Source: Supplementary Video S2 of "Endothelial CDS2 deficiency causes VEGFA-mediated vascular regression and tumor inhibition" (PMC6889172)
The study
The authors remove CDS2, an enzyme needed to recycle phosphoinositide lipids, in zebrafish embryos and in mouse endothelium, and test how blood vessels respond to the growth factor VEGFA.

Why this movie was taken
It shows a cds2 mutant zebrafish embryo with only its own (endogenous) vegfa, for comparison with mutants in which vegfa is overexpressed by heat shock. Endothelial cells carry fli1a:eGFP (green). The single panel shows the trunk of a live, anaesthetised embryo mounted in agarose: intersegmental vessels (ISVs) extend up from the axial vessels (dorsal aorta and cardinal vein). Confocal time-lapse, 12 min per frame, from 36 to 52 hours post fertilization; the printed clock runs from 00:00:00 to 16:00:00 (hours first). Scale bar 50 µm. The authors added arrows and a text label to the last frame.

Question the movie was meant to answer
How do the ISVs of a cds2 mutant behave over this period when vegfa is not experimentally raised?

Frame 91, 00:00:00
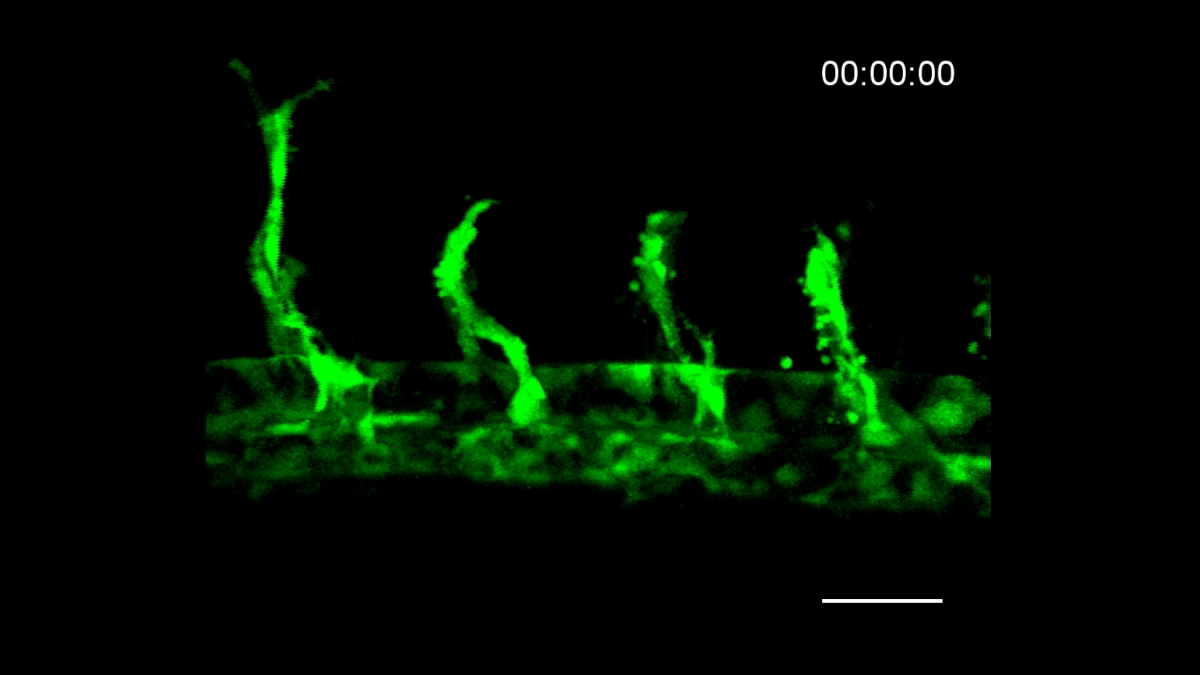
The trunk vasculature is being built here by fli1a:eGFP-labelled endothelial cells. The dorsal aorta runs above the cardinal vein, and intersegmental vessels (ISVs) sprout from the aorta between the somites. Normally, Vegfa from surrounding tissue activates Vegf receptors on the leading tip cell, which migrates dorsally with stalk cells behind it. In wild-type embryos, tips usually reach the dorsal side, branch and join neighbours into the dorsal longitudinal anastomotic vessel by about 36 hpf. Secondary sprouts from the vein then join some ISVs or contribute to lymphatics.

Vegf receptor signalling consumes PIP2 through PLCγ and PI3K. CDS2 makes CDP-diacylglycerol, needed to resynthesise phosphoinositides, so its loss should limit sustained signalling. The movie tests whether cds2-mutant ISVs advance, stall or retract with only endogenous vegfa.

At 36 hpf, sprouting has clearly begun but is incomplete. One ISV extends a forked tip dorsally, whereas the next three end roughly 60 µm above the aorta, and no dorsal vessel links them. Bright cells bridging the vein region and ISV bases are probably secondary sprouts. Rounded protrusions and detached fragments along the shorter ISVs suggest blebbing or stressed cells, but a single frame cannot separate slow growth from arrest or regression.

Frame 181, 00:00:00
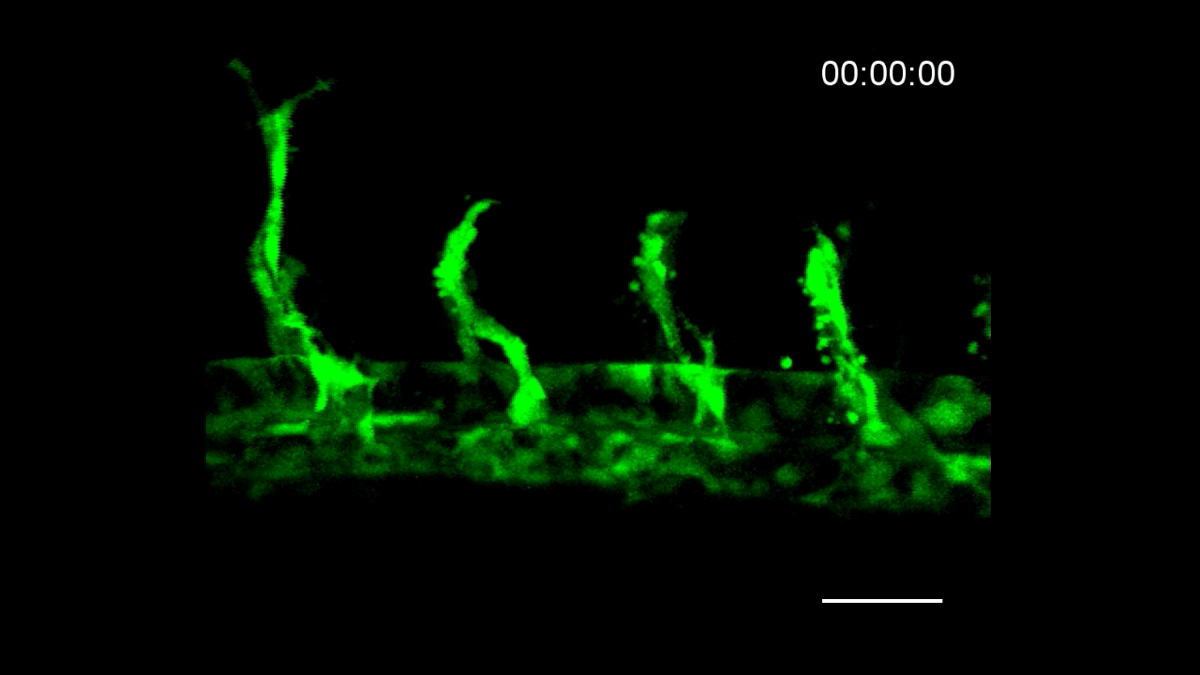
No biological time has passed: the clock still reads 00:00:00 and every endothelial cell keeps its shape and position, so the pause says nothing yet about whether these sprouts are stalled or moving. It does fix the baseline. The authors' measurements put the tallest ISV at 97 µm above the aorta, the next at 63 µm and the most bleb-covered one at 57 µm. The 97 µm ends at the base of the fork; the tallest ISV's two tip branches reach about 20 µm further.

This spread within one embryo shows that cds2-mutant endothelial cells can still sprout on endogenous Vegfa, but to unequal extents. Maternal CDS2 or the related enzyme CDS1, which remains functional in cds2 mutants (PMC7058007), may sustain early phosphoinositide supply, with sprouts differing in when that supply runs short; this is a guess. The test is whether these heights later rise, hold or fall.

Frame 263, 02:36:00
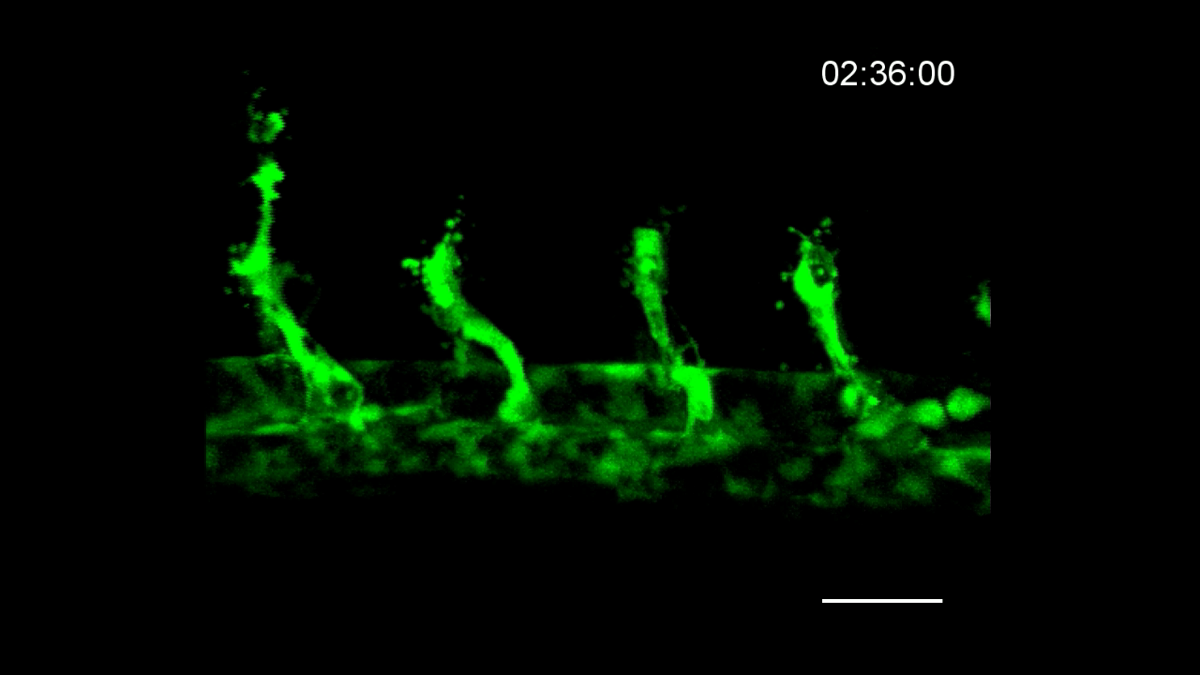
The ISVs have switched from stalling to regressing, and only endogenous Vegfa is present. The tallest ISV holds its forked tip for about an hour, loses the fork's branches by about 2 h, then its distal cell breaks into separate clumps by 02:36, faster than it had been shortening. The next ISV withdraws its hooked tip by roughly 10 µm, shedding beads where the tip had been, and its thin root to the aorta narrows while the thick link toward the vein persists. The other two hardly advance. The most blebbed one clears many stalk beads but opens a hole near its tip, possibly a vacuole or a gap between cells.

Loss begins distally while the aorta and vein stay continuous, so active sprouts seem more vulnerable than established vessels. Falling PIP2 could weaken survival signalling and the membrane's hold on cortical actin, producing blebs, but this is a guess: without added VEGFA, CDS2-depleted cultured human endothelial cells kept near-normal PIP2 for 16 h and did not show increased apoptosis (PMC7058007). The fragmentation resembles apoptosis, but fli1a:eGFP alone cannot confirm cell death.

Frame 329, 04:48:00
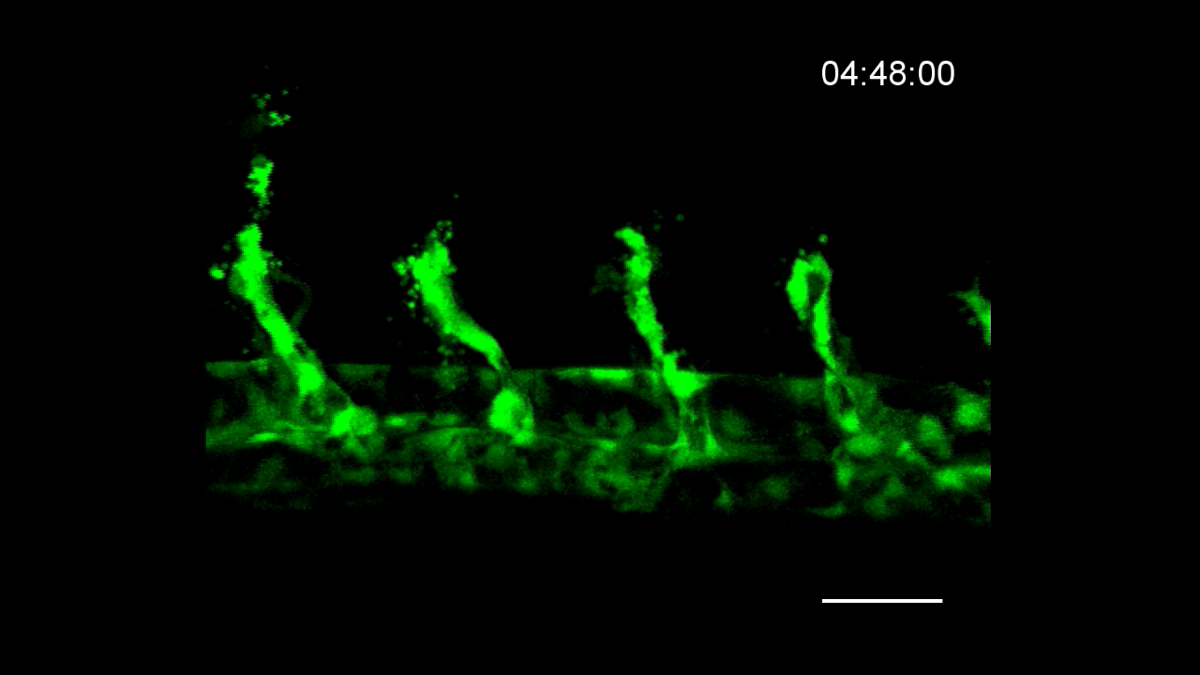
The ISVs keep regressing, but unevenly: cells lose contact with one another more than whole sprouts shorten. In the tallest ISV, the thread joining the distal fragments to the stalk breaks within minutes of 02:36. The topmost fragment then slowly disperses into specks, while the stalk below stays rooted and blebbing. The second ISV barely shortens, but its thin aortic root breaks up by about 03:36. Its ventral link, which I described as persisting, also narrows to a faint strand as the basal cell rounds up, so thinning is not only distal. The fourth ISV lowers its tip by several micrometres, and its hole lengthens into a loop.

The third ISV shows that mutant endothelium can still move: its basal cell shifts dorsally while trailing processes toward the vein, probably a secondary sprout. In other work, venous sprouting depends mainly on Vegfc, so that cell may be less exposed to Vegfa-driven phosphoinositide loss, though this is a guess. Weakened junctions or cell death could explain the separations; GFP cannot distinguish them.

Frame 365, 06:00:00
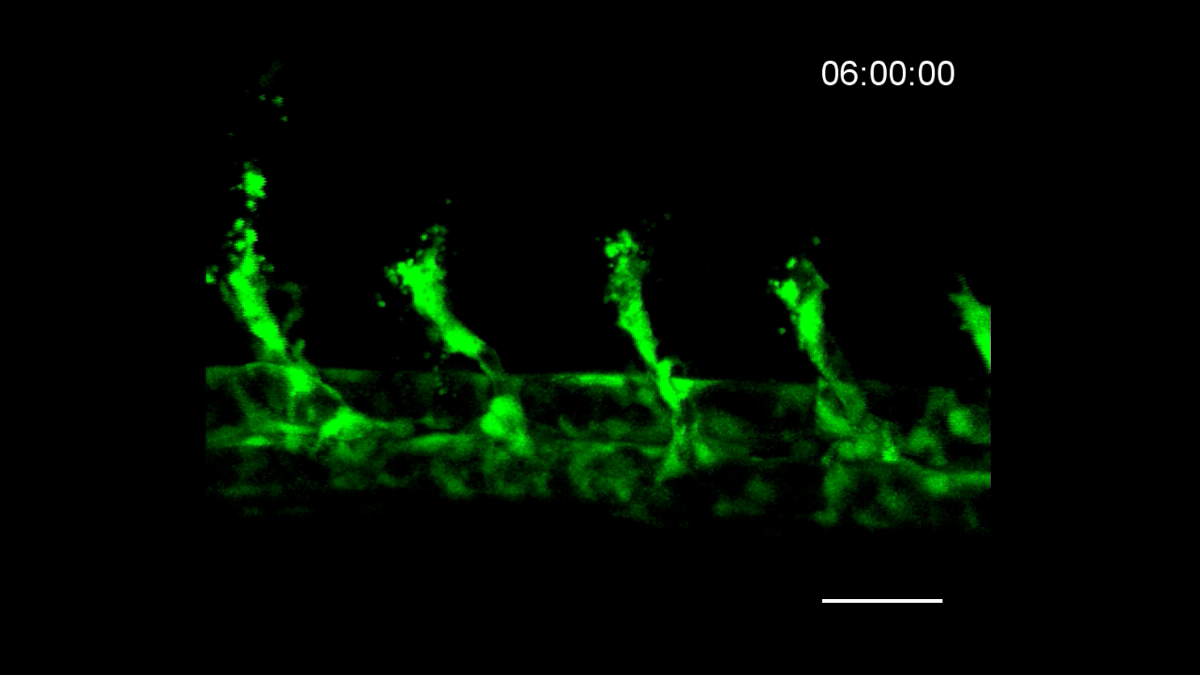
The sprouts are coming apart in place rather than being pulled back. ISV tips lose little height over this 72 min, but their cells keep breaking up. In the third ISV, the tip cell rounds up by about 05:12, then sits among beads above an increasingly patchy upper stalk. In the fourth ISV, the bright wall along one side of the loop shrinks into clumps between 05:24 and 06:00, while the opposite wall and the space it encloses persist; one of the cells around the cavity is probably failing, not the whole tip. In the tallest ISV, beading spreads down into the upper stalk while its ventral link thins to a thread.

The second ISV's thinned ventral link shows two fine walls around a small gap from about 05:00, so hollowing may be beginning there. The third ISV's basal cell stretches a thick process back toward the vein around 05:36, then thins it by 06:00, so the dorsal shift I described was not steady advance. The edge ISV keeps pointed, largely unbeaded processes, so mutant cells are not all failing together.

Rounding followed by beading suggests lost adhesion and probably apoptosis, perhaps from weakened survival signalling. Continuous axial vessels argue against general endothelial collapse.

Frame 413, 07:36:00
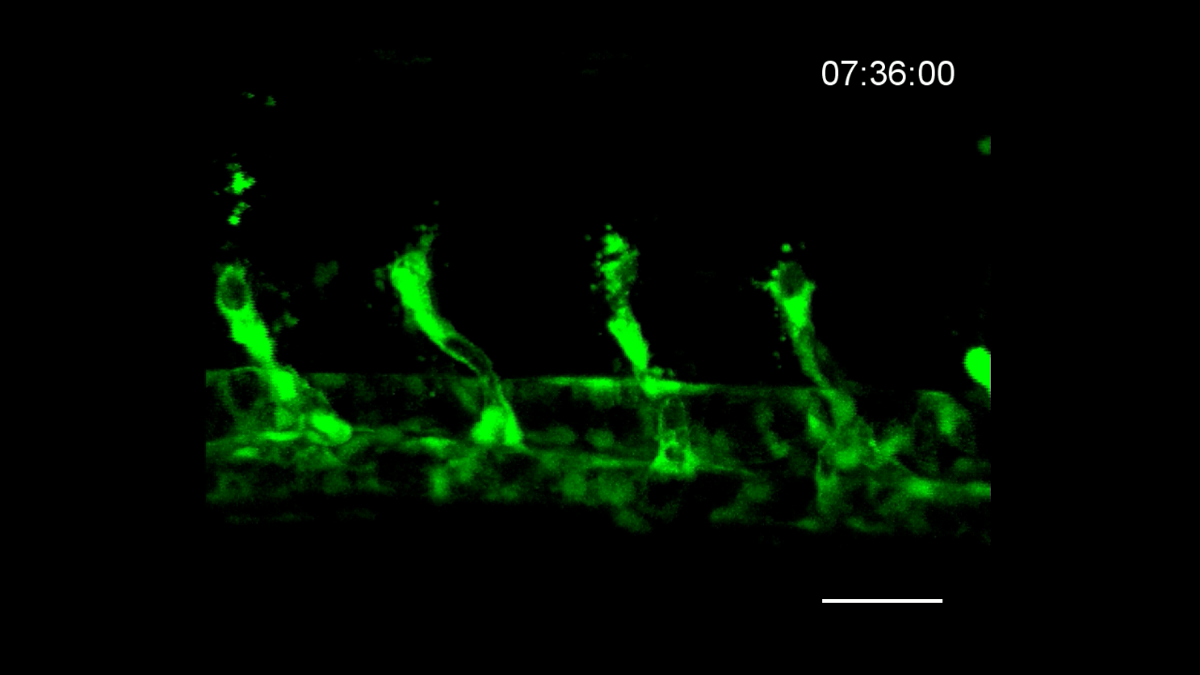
Breakdown continues, but surviving stalk cells are now reorganising as well as breaking up, and only the tallest ISV clearly shortens, by roughly 15 µm. Its beaded upper stalk opens into a rimmed cavity between 06:12 and 06:24. Bright bodies sit within its outline until about 07:00 and are nearly gone by 07:12, and the attached stalk now ends at this cavity, below the detached fragments. It could be a blind lumen, a vacuole or a space holding engulfed debris.

In the second ISV, the small gap in the root lengthens from 06:24 into a thin-walled, tube-like link with its ventral cell, so the thinning I described was not final disconnection. This is probably lumen formation, though flow is not visible. Its former root to the aorta, by contrast, is gone. The fourth ISV's tip keeps its cavity while beads leave its side, so the surviving wall is holding together.

The third ISV's upper stalk becomes patchier. The edge ISV abruptly loses its pointed processes after 07:00 and is compact by 07:36, through retraction, death or mitotic rounding; daughter cells would support mitosis.

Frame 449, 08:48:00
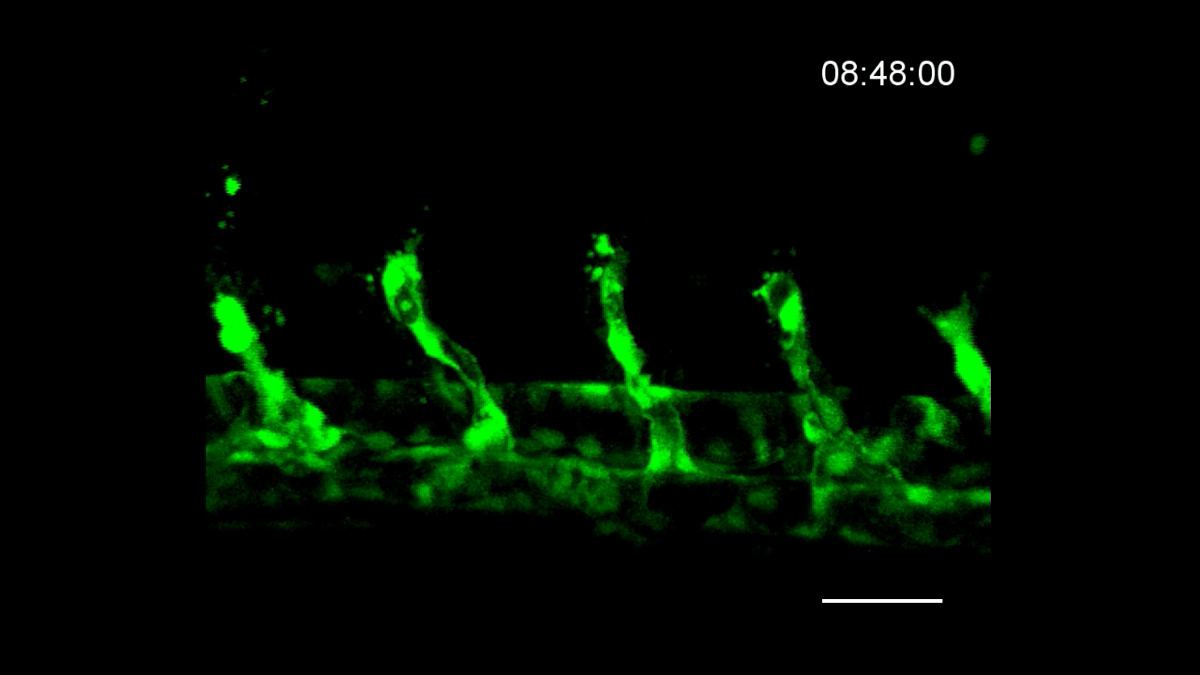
Some mutant cells now round up and recover their shape instead of failing. The edge ISV's compact cell shows a notch at 08:00, begins to elongate and by 08:48 has a forked dorsal tip, so its rounding was reversible and not death. That fits mitosis or temporary retraction; a second daughter cell cannot be confirmed because the cell is cut off by the field edge.

The tallest ISV does something similar. Between 08:00 and 08:12 its cavity disappears and the stalk cell beside it becomes compact and bright, then pinches into two lobes by 08:24–08:36 that keep this form to 08:48, on a narrowed stalk about 40 µm above the aorta. Dividing sprout cells round up and can collapse their lumens in normal zebrafish ISVs (PMC4610218), so this is probably a division, though two adjacent cells contracting together would look alike. The detached fragments above keep dwindling, probably cleared as debris.

The second ISV hardly changes height but hollows near its tip from about 08:12, ending with a bright body inside a cavity, while its root stays tube-like. The third ISV's link to the vein fills out as its upper stalk thins.

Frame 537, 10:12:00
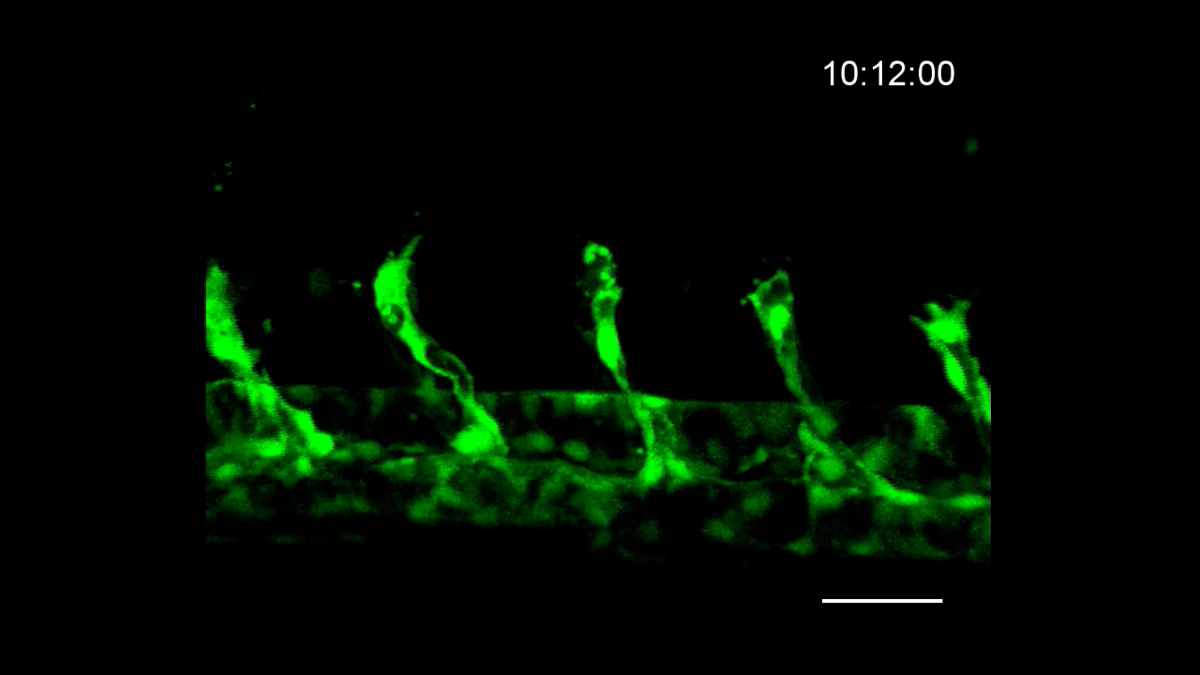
Most sprouts have stopped shortening, and several partly re-extend, so mutant endothelium still has usable motility on endogenous Vegfa alone. In the tallest ISV the two lobes separate at 09:00–09:12 and both flatten along the stalk, as daughter cells would; the stump then lengthens to about 52 µm above the aorta, roughly 10 µm more than at 08:48. The second ISV draws out a pointed tip process by 09:36 and keeps its tube-like root, while a pale stub rises from the aorta where its earlier root had broken away. The fourth holds its height. The authors' label at 10:00 marks the second, fourth and edge ISVs as remaining.

Recovery is uneven. The third ISV's tip stays beaded, and its broad ventral link narrows, reversing the filling-out I described. The edge ISV resolves at 09:36 into two bright bodies behind its forked tip, which favours mitosis over simple retraction.

The detached fragments have nearly gone, probably cleared as debris. Low Vegfa demand may let CDS1 or residual lipid recycling sustain enough PIP2 for survival and protrusion; this is a guess.

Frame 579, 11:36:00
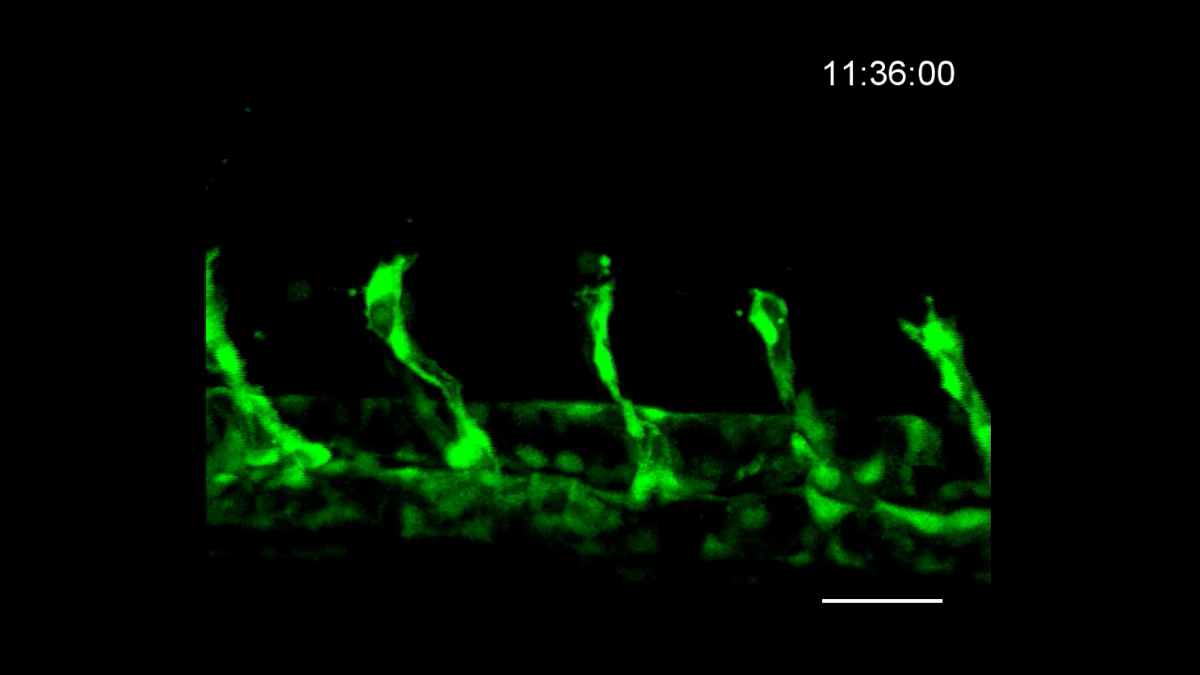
Regrowth and loss now proceed side by side in neighbouring sprouts. The tallest ISV lengthens from about 52 to about 65 µm above the aorta by 10:48 and stays there to 11:36, at the field edge, where its tip may be cut off. The third ISV goes the other way: its beaded tip disintegrates from about 10:48, leaving a dim remnant with one bright bead above an attached stalk roughly 15 µm shorter. That stalk stays continuous and raises fine processes, so its surviving cell probably still has motile actin.

The second ISV's pointed tip becomes blunt. Bright bodies in its cavity drop from two to one, then vanish by 11:00, which favours digestion of engulfed debris over a perfused lumen. Its tube-like root narrows to a slit by 11:36, suggesting an unstable lumen, probably without flow. The fourth ISV holds its height approximately, but its stalk ends just short of the aorta, joined only by a dim strand, and its oblique link to the vein parts into rounded cells and a separate band. That weakens the idea that venous connections are preferentially maintained. The edge ISV keeps its processes.

Endogenous Vegfa thus seems to permit local protrusion without coordinated growth.

